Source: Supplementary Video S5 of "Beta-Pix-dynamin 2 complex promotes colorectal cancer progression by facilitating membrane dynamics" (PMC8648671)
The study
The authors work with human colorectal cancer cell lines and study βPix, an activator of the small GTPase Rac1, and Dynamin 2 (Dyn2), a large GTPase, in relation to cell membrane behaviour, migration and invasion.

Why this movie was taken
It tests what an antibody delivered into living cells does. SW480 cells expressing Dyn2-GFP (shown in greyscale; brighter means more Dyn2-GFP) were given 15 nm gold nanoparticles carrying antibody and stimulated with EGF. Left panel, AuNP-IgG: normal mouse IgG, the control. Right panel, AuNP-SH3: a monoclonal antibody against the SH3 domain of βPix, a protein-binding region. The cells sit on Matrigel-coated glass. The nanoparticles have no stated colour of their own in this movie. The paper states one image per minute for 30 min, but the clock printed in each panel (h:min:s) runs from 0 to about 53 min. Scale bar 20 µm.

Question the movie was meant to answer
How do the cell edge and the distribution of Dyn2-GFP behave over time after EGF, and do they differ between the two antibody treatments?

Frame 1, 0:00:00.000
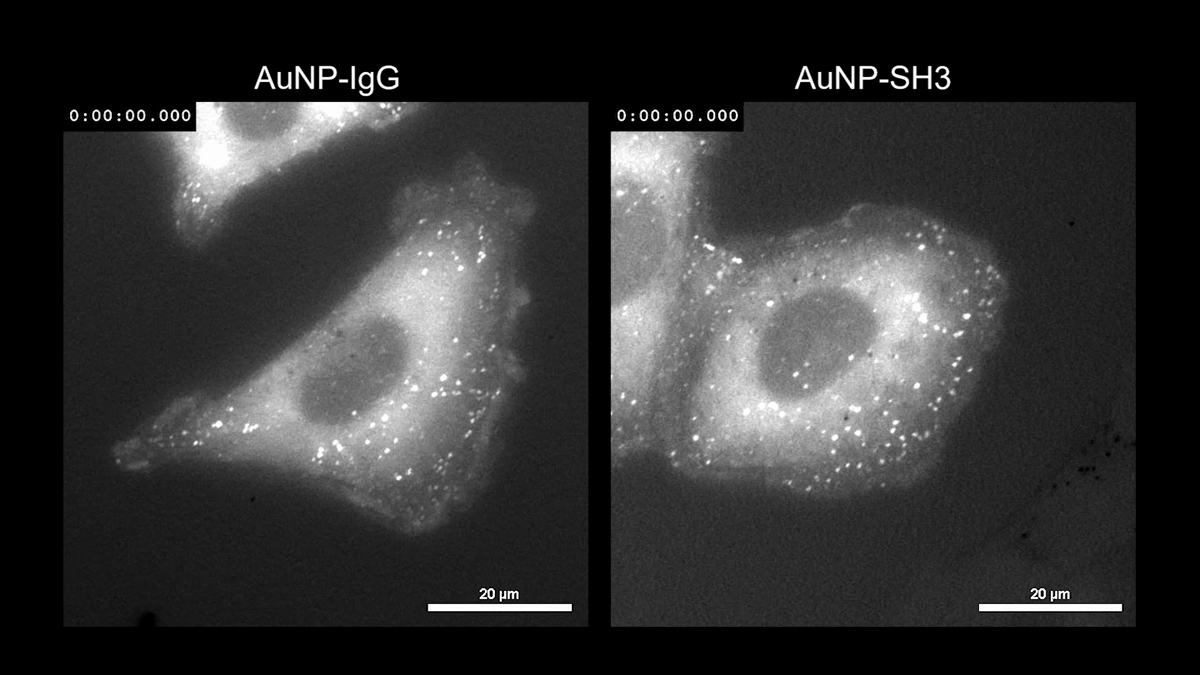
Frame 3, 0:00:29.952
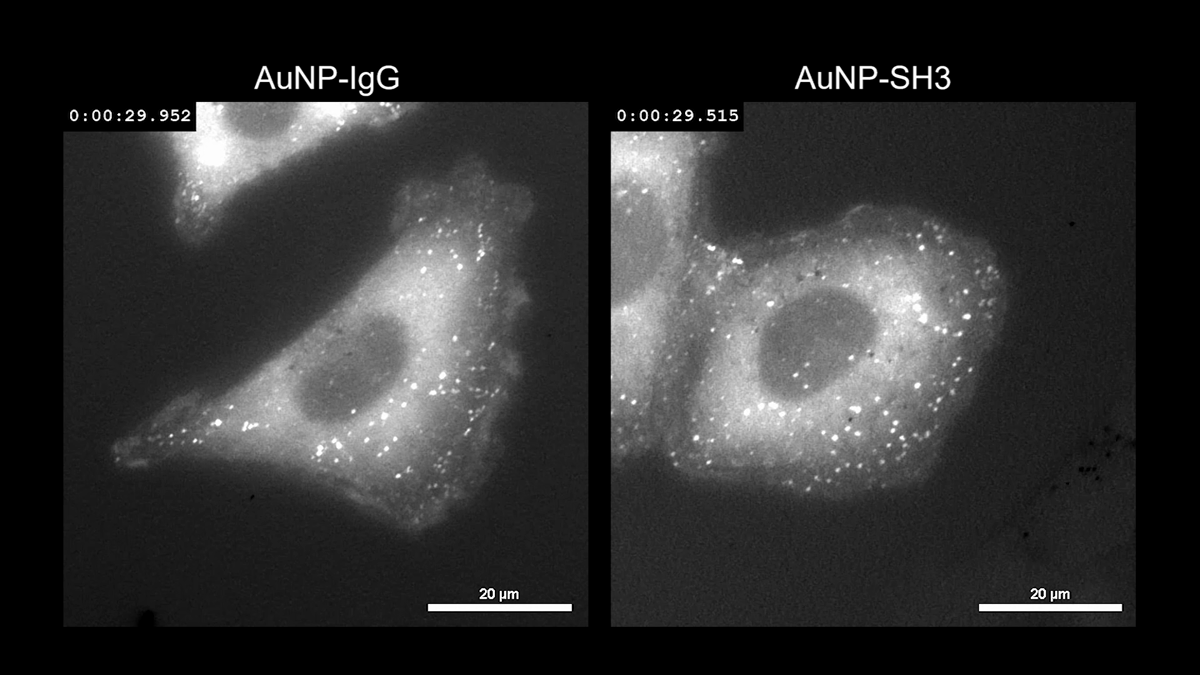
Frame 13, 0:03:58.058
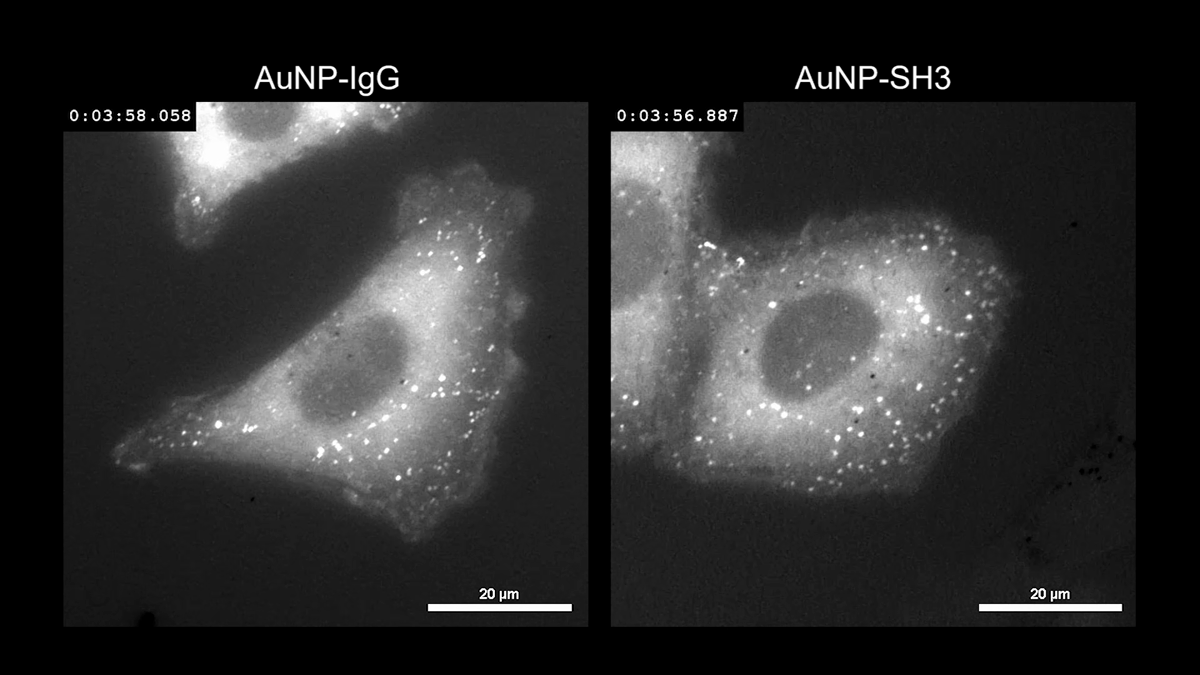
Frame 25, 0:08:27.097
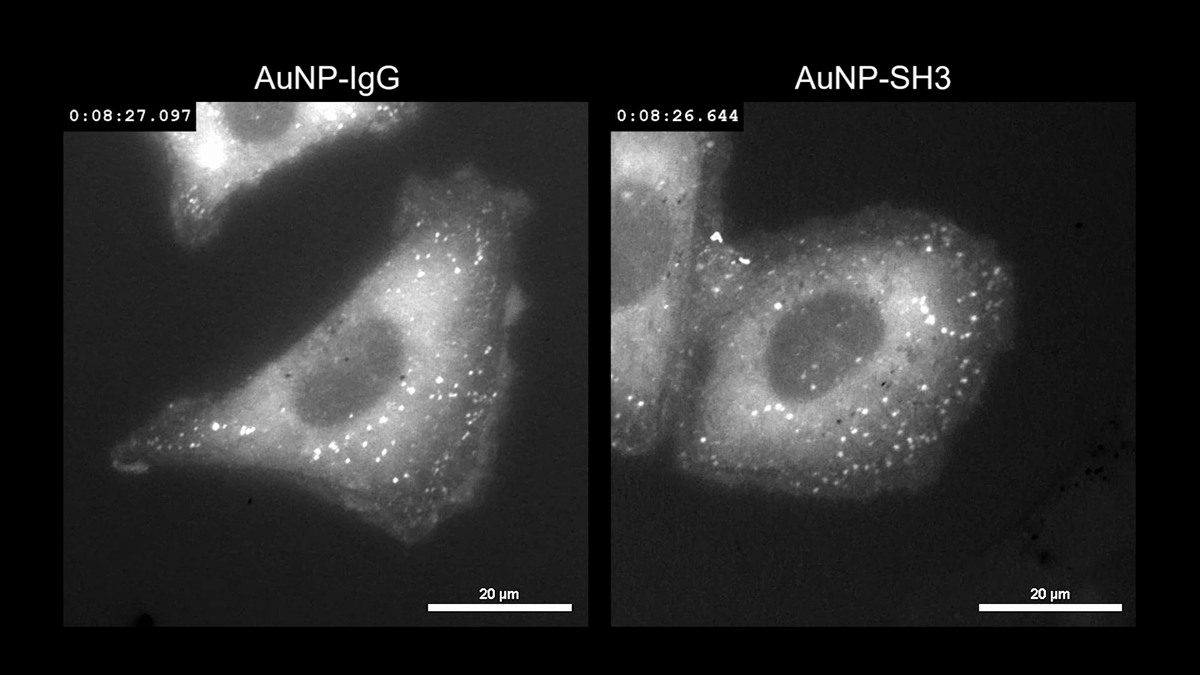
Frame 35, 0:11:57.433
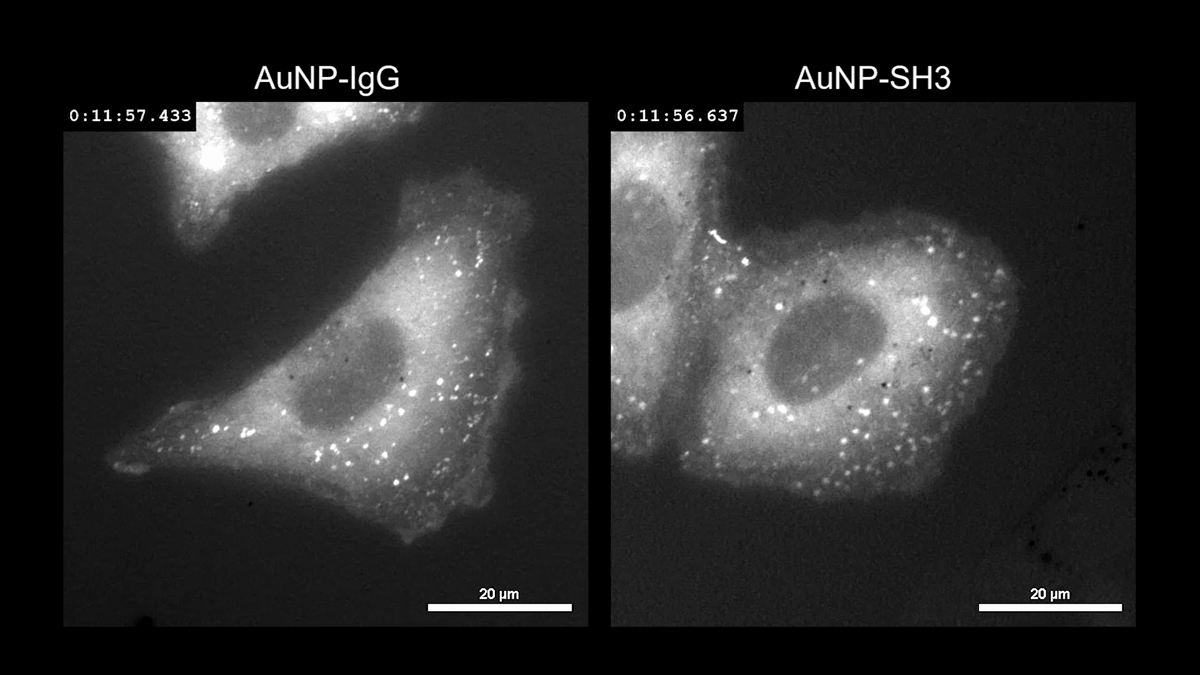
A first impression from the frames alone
Dyn2 occupies a persistent, reshaping linear structure at the free end of a cell-cell contact. Seen: two very bright Dyn2-GFP bars sit at the concave junction margin throughout the 53 minutes. They bend, hook, condense and stretch without visibly breaking. They are often aligned end to end. Around frames 81-91 a spot, a bar and a second spot lie on one line, and at frame 39 the longer bar almost reaches the other. Known: dynamin can coat curved membrane and can also associate with actin bundles, so a tubule is not the only candidate. Inference: both bars may be patches of Dyn2 on one longer, unlabelled structure, such as a membrane fold, tubule, intercellular bridge or actin cable bordering the junction. The background does not mention such a structure. Only one contact shows it clearly.

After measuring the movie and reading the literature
Lasting dynamin-2 bars at one cell-cell contact
At the only cell-cell contact that could be examined, two bright bodies of tagged dynamin-2 persist for 53 minutes and change shape near the contact's open end, with no visible dynamin-2 thread joining them; what they are is untested.

This rests on one contact in one movie, and the tests that would identify the structure (membrane, cadherin, actin or clathrin label, depth, unsaturated pixels, endogenous protein) cannot be run on it.

What is seen: just inside the concave edge where the main AuNP-SH3 cell meets its neighbour, two very bright Dyn2-GFP bodies are present in all 108 unique images. The left is a real bar, 1.3-4.1 µm long, that bends, hooks, stretches and condenses. The right is shorter and looks like a spot in 44 of 108 images. They creep by under 0.2 µm per image, mostly carried with the cell. The left bar is usually one piece, but fragments appear in 6-16 images. The basic sighting is right, with small corrections.

The idea that both belong to one longer structure cannot be decided. Against it, no continuous Dyn2-GFP signal joins them: the best path falls 4.4 grey levels below the local median, against +14.6 above it between puncta elsewhere. That comparison is biased, because the gap lies in the darker margin. Only the left bar points along the joining line, and it also runs parallel to the free cell edge, which could give the alignment. Brightness changes are uncorrelated, within saturated pixels. For it, a faint third spot recurs in the gap in 83% of images, versus 34-67% on control lines. An unlabelled cable or fold remains possible.

Focus drifts here: peripheral spots blur from 0.66 to 0.96 µm; the left bar widens less overall but peaks midway, and the right body widens too. Height is therefore unknown, and early brightening may partly be focus. Other persistent clusters, including one in the IgG cell, reach about 3 µm and are visibly several pieces. Saturation could hide the same in these bars, so a chain of plaques or endosomes is nearly as likely as a membrane fold.

Repeats are not testable: the IgG cell has no contact, the other Dyn2-GFP movie shows a lone cell, and the rest carry other labels or none. Fig. 7d magnifies the opposite edge; the passages and legends read do not mention the bars. An effect of antibody or EGF is untested.

The nearest paper opened shows endogenous and GFP-tagged dynamin 2 at curved endothelial junctions with SNX9. Junctional Dyn2 is therefore known in kind. What is left is one bar lasting 53 minutes near one colorectal-cancer contact: a modest lead.

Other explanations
(1) Chains or clusters of clathrin plaques/endosomes, or overexpression clusters, that merely lie near the edge, about 38%. For: other persistent Dyn2-GFP clusters about 3 µm long exist in both panels and are visibly several pieces; saturation would hide the same here; the left bar shows fragments in 6-16/108 images; Dynamin II is on clathrin plaques (PMC5511353). Against: the left bar is usually one smooth component.
(2) One unlabelled tubule, bridge or actin cable carrying both patches (the first reader's inference), about 15%. For: left bar points at the right body (80% <15°); third spot in 83% of images versus 34-67% in controls. Against: no continuous Dyn2-GFP signal; right body mostly not collinear; edge-following gives the left bar the same alignment. Dyn2-GFP alone cannot exclude an unlabelled link.
(3) Pure optical artefact, about 2%: the bodies move, reshape and travel with the cell. Dark dots elsewhere may be gold; nothing ties gold to the bars (inference).
Separate question, cause: an effect of the SH3 antibody or EGF cannot be told. The bodies are present at frame 1 and there is no IgG contact.

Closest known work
Nearest: PMC13404086 (opened by keyword). Endothelial asymmetric junctions have membrane folds that recruit BAR proteins; endogenous dynamin-2 and dynamin-2-GFP appear there with SNX9 during VE-cadherin internalisation, and partial dynamin-2 loss lengthens junctions and their lifetimes. Same: Dyn2 concentrated at cell contacts, seen live with Dyn2-GFP. Differs: HUVEC, cadherin marker, recruitment during internalisation. Left as new: only a 53-min persistent, reshaping Dyn2-GFP bar at one colorectal-cancer contact, with junctional identity unproven.
PMC4947187 (not opened; abstract): pacsin2 at trailing ends of focal adherens junctions.
PMC10281519 (opened): pacsin 2 and dynamin 2 colocalise at the T24 cell periphery; cites dynamin 2 in E-cadherin uptake.
PMC5511353 (opened): Dynamin II on clathrin plaques in HeLa; supports rival 1.
PMC8371123 (opened): Dyn2-GFP plasma-membrane puncta and submicron rings, not junction bars.
PMC2869327 (opened): dynasore-sensitive endocytosis at MDCK multicellular junctions; no Dyn2 imaging in passages read.
PMC9127447 (not opened; abstract): dynamin 2 and actin bundling.

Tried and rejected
Phase correlation on the cell-free corner returned exactly 0 shift in all sampled frames, probably fixed camera pattern; nucleus template matching was used instead. The first intermediate-spot count (99/108) was too liberal; with a fixed prominence it became 83%, versus 34-67% on displaced lines. Left-bar intensity versus focus blur: r=0.50 overall, 0.14 after the first 20 images, so early brightening may be focus. The claim that bar sharpness proves a different height was dropped: the right body widens and the left bar peaks at 0.96 µm midway. Automatic object lists also caught scale-bar text, which was ignored. Ten literature searches.

